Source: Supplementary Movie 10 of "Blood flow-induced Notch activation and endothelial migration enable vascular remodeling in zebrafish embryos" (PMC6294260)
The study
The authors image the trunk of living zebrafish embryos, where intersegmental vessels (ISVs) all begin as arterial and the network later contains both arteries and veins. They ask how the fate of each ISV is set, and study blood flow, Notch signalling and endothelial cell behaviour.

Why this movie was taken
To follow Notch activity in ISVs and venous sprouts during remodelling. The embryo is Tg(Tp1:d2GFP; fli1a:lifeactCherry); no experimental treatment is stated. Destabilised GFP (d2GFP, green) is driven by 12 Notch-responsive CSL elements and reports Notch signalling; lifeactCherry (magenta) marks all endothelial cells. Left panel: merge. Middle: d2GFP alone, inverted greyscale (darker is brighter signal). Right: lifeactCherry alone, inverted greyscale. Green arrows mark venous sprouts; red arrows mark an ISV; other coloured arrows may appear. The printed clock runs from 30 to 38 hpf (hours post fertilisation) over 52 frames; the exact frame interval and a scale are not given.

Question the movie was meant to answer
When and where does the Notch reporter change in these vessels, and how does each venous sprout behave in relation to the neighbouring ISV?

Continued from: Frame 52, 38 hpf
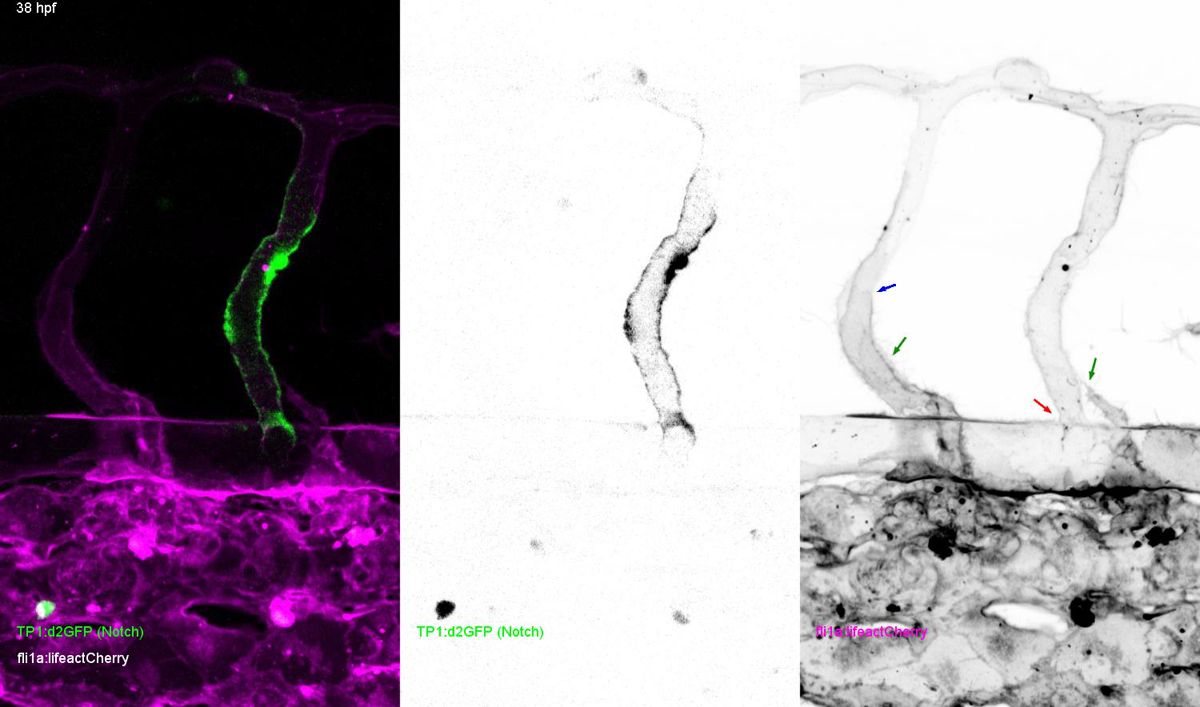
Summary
Zebrafish ISVs begin as branches of the aorta. Venous sprouts then either join an ISV and give it a venous inlet, or leave it arterial. Both outcomes appear here side by side. At 30 hpf both ISVs are rooted in the aorta, with little Tp1 reporter. From 31 to 32 hpf the right ISV switches on Notch signalling in individual cells and its lumen widens, while the left stays almost silent. The left sprout touches its ISV by about 32 hpf, spreads into its base by 33 and builds a lumenised stalk by 35, which at 38 is about a third wider than at 34. The left ISV's aortic root narrows to a strand at 33 and a spur by 34, so this vessel is probably becoming a vein. In the right ISV, Tp1-positive cells shift toward the aorta, most clearly from 33 to 36 hpf, then pause; by 37–38 reporter outlines the aortic mouth. The right sprout meets this ISV from 30–31 hpf and opens a lumen at 32–33. That lumen collapses by 34, the contact thins to a thread and seems detached at 35, and the sprout then probes again without incorporating.

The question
The movie answers the question partly. It shows the timing and place clearly: the Tp1 reporter rises in the right ISV from 30–31 hpf, is strong by 34 and marks the root and mouth by 37–38. This rise overlaps the sprout's first contact but precedes the lumen in the sprout and its detachment. In other work, most reporter-positive future arteries activate Notch before a sprout connects [PMC6737902]. The left ISV is nearly silent before its sprout arrives and stays so, and neither sprout shows clear reporter. The left sprout incorporates (32, 34 and 37 hpf frames); the right one connects transiently, loses its hold and remains beside the ISV (32, 34 and 38 hpf). Early Notch activity thus correlates with keeping the aortic link. It is not a simple switch: in another movie of the study, an ISV with reporter at 30 hpf loses it as it becomes venous. Two vessels without perturbation cannot show cause, reporter lag blurs onset, and flow and complete loss of the left root are not directly visible.

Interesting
Notch activity is mosaic within the arterial ISV. Strong Tp1 cells shift ventrally while the shaft top stays reporter-poor; the upper cell covers about a fifth of the shaft between 33 and 35 hpf. Signalling cells may preferentially migrate to and secure the root. Confidence is good for movement, low for purpose. Nuclear tracking with mosaic Notch inhibition or activation would test this.

A Tp1-positive body beside the left sprout brightens by 32 hpf and nearly fades by 35, as the sprout incorporates. At first it fills a lifeactCherry-poor gap between the sprout's processes, so it may be a non-endothelial neighbour rather than an aortic cell. The change is clear, but its identity and link to the sprout are uncertain. Photoconversion, optical sections and sprout ablation would help.

The right sprout holds its ISV for about four hours, with a lumen for roughly one and a half of them, yet still lets go. In other work, at least 77.5% of future arteries pass through such a transient lumenised link before the sprout disconnects, often to form lymphatics [PMC6737902]. Here the Notch-active wall may resist a lasting fusion, or the sprout may be a lymphatic precursor. The behaviour is fairly certain, the explanation is not. Junction imaging, later lineage tracking and Notch loss in that ISV would separate these possibilities.

